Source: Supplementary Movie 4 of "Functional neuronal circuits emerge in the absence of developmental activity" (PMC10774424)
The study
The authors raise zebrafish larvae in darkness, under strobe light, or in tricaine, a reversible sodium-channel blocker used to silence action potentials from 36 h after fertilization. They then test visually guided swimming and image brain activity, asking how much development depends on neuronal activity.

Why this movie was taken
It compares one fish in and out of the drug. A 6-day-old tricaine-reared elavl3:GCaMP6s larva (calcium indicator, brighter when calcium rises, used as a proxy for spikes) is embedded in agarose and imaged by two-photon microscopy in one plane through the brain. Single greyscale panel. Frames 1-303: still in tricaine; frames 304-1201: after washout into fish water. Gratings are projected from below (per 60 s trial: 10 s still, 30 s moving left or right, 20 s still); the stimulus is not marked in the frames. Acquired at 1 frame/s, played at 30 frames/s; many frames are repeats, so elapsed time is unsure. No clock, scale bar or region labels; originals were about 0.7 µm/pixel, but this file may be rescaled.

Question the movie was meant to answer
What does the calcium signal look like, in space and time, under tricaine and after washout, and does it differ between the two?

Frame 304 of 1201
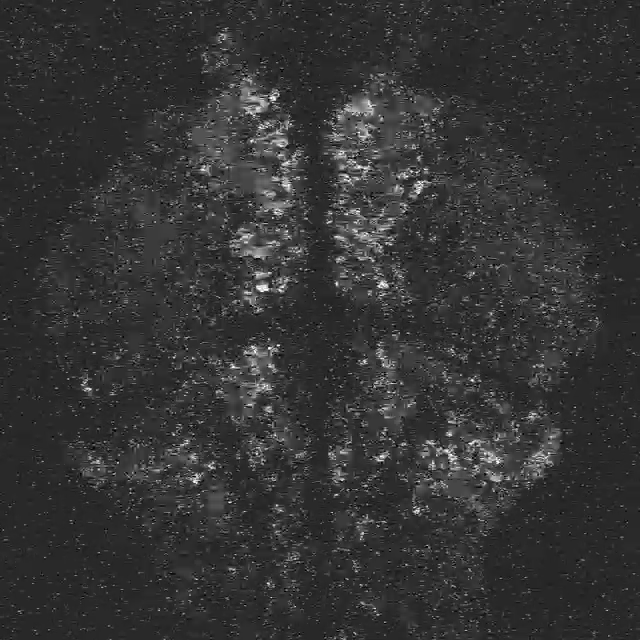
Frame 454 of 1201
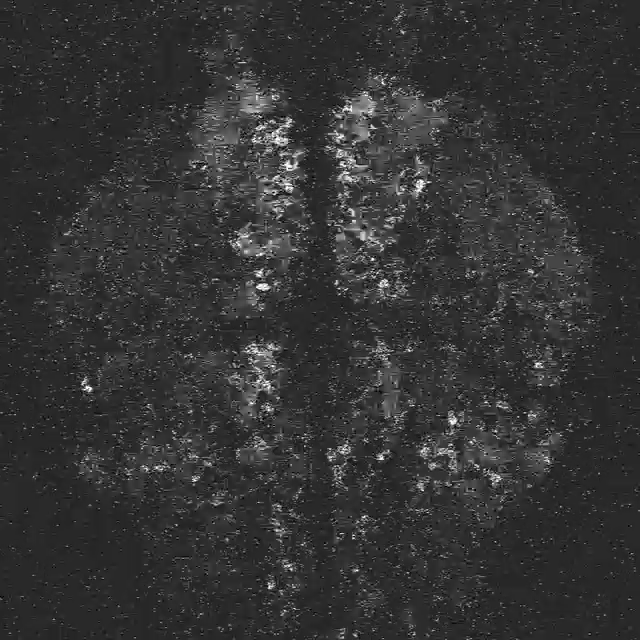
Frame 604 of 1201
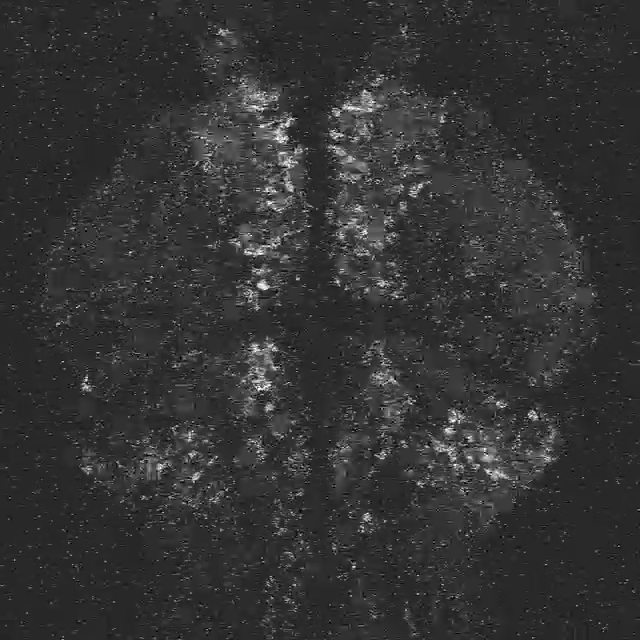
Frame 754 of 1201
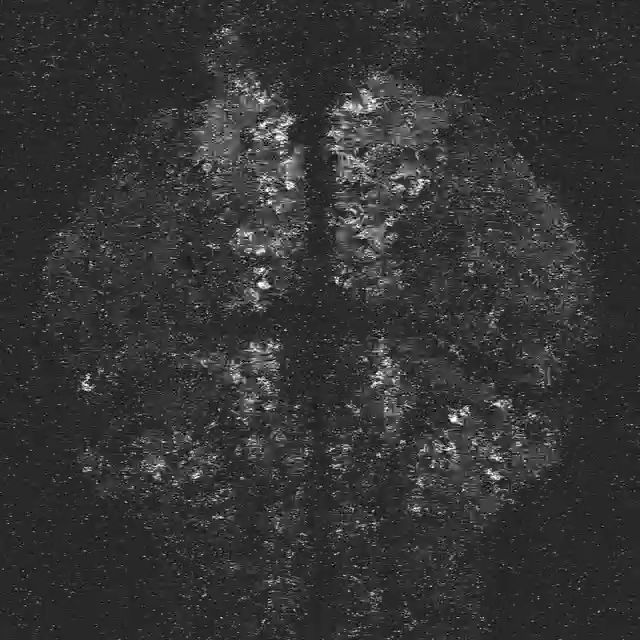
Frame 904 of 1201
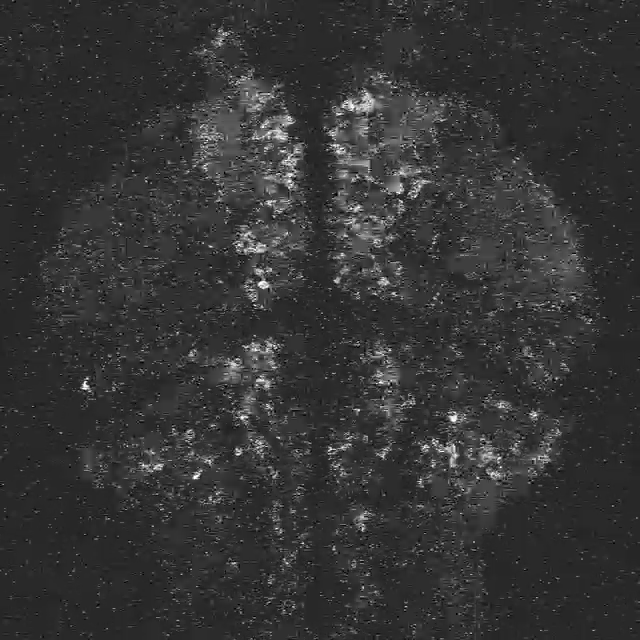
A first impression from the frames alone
Visual response is present in the first filmed trial after washout and does not build up over 15 trials. The frames show a rise in all 15 complete grating-length periods. The first rise is about 39% on the right, within or above the later range of roughly 23-35%, and the left stays near 15-24%. No gradual recovery or practice effect is visible. Ganglion cells are known to need sodium spikes to send motion signals to the brain, so the pathway was working soon after release. Inference: retinal input to the pretectum was wired during the block and only needed spiking restored. Maturation in the unfilmed washout gap, or residual spiking during rearing, remain possible.

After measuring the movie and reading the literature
Pretectum answers motion from first filmed washout trial
In the one fish filmed, two patches of a visual brain region responded in all 15 stripe-motion trials shown after the drug was removed, including the first, but one patch grew during the film, and the paper's own figures show most units recovering over one to three hours.

This larva was kept in a sodium-channel blocker from 36 h until imaging at six days. The reader saw a pretectal response already present in the first trial filmed after washout, with no build-up. The film has no stimulus log, no clock and no record of the washout itself, so cause and time since release cannot be tested here.

What is seen is firm. In one fish, two cell-poor patches in the area the paper labels pretectum rise in 15 of 15 trials on each side, and every rise exceeds anything the same measure finds in tricaine. The period is 58.7 frames, matching the protocol but not the encoder's 60-frame cycle. The first onset is abrupt.

Other measurements go against the wording. The first right response is the largest of 15 in all six analysis windows, not inside the later range. On the left, responses grow after trial 1 by about 5% of the mean per trial (p 0.007, uncorrected), and in four of six windows below p 0.05. The right trend is weaker (p 0.08). Axial drift remains possible. 'No steep rise' stands for the right; 'does not build up' is not shown. Nor is the response brain-wide: 37 of 528 cell-sized spots respond, 16 of 25 within the patches and 21 of 503 elsewhere, and the left tectal neuropil is not locked.

The film covers about 15 minutes if its frames are one second apart. The paper puts emergence of responsiveness in lifetime-treated fish at about 90 minutes. Fig. 4d shows a minority of units responding at the start of washout and the rest building up over about three hours. Supplementary Fig. 14 shows two units responding in the first washout trials; Figs 15 and 16 show ten that take two or three hours. The best reading is that the movie captures the early group. A later block is possible; the legend is the main timestamp.

That these inputs were wired without spikes is the authors' conclusion and fits. This movie cannot separate retinal axons from pretectal dendrites, and it cannot exclude maturation in the unfilmed gap, which a reviewer raised.

Early visual activity is therefore in the source paper. The nearest outside paper, PMC8996001, found pretectal motion cells with unchanged tuning under acute tricaine. What remains is a trace of two patches in one fish. It hints that input recovers before its targets, and needs continuous imaging with labelled retinal axons.

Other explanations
(1) Later recording block, so a plateau is expected: about 25%. For: no clock; steady brightness; population recovery about 90 min. Against: the legend.
(2) Recovery still under way: about 45% as a component. For: left rises after trial 1 (p 0.007). Last five / first five is left 1.49 (1.08-2.22), right 1.09 (0.85-1.38). A median-type logistic (midpoint 87, constant 16 min) predicts 1.86-fold growth: compatible with left, not right; but it also predicts about 0.4-1% of maximum size, against clearly large responses. Fast logistics (midpoint 5-10 min) predict 3.2-3.5-fold, outside both intervals. The large trial 1 lowers these ratios, so they are not decisive.
(3) Adaptation or arousal enlarges trial 1 and masks growth: about 35% as a contributor. For: right trial 1 largest; cerebellar-region signal falls during it. Against: one event.
(4) Rapid maturation in the unfilmed gap: about 10%. The paper answers it with tuning emerging together with responsiveness; a reviewer raised it; this film cannot exclude it.
(5) Spiking during rearing: 10-15%. Against: no locked signal in tricaine here; Supplementary Fig. 4b lifetime units flat in tricaine; patch recordings by text and legend. All test the end of rearing or hours of drug, not four days continuously.
(6) Encoder cycle (60 frames), motion or display artefact: under 2%. Against: 58.7-frame period drifts against it, confined to patches, absent in tricaine.

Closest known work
PMC10774424 (source, opened): nearest; same fish and same claim of early activity; plots units and regions, and shows most building up over hours. PMC8996001 (opened, passages): acute tricaine in normally reared larvae leaves a reduced set of pretectal motion cells with unchanged tuning; optokinetic behaviour back in about 11-15 min. Same pretectal robustness; no lifelong block. PMC11458748 (opened, passages): acute tricaine and brain-wide activity at 4 dpf; notes that a visual block could arise in the retina; no rearing. PMC2647910 (opened, passages): dark rearing, APB or botulinum toxin leave retinal and tectal lamination intact; anatomy, not responses. PMC3685220 (abstract only): review arguing direction selectivity may be hard-wired. Left as new: only the trial-by-trial trace of two neuropil patches in one fish.

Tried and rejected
Fixed 60-frame trials gave a false decline (rho -0.95, -0.98); withdrawn because the fitted period is 58.7 frames. Encoder cycle rejected. In-plane drift corrected, conclusions unchanged. Odd/even direction signal: none above chance. Trial-type clustering: first component 11% of variance. My earlier statement that the missing direction signal favours an early block is weakened, since Figs 2e and 4e show some tuning in block 1 and order may be random. Six window choices: right trial 1 always largest; left trend significant in four of six.

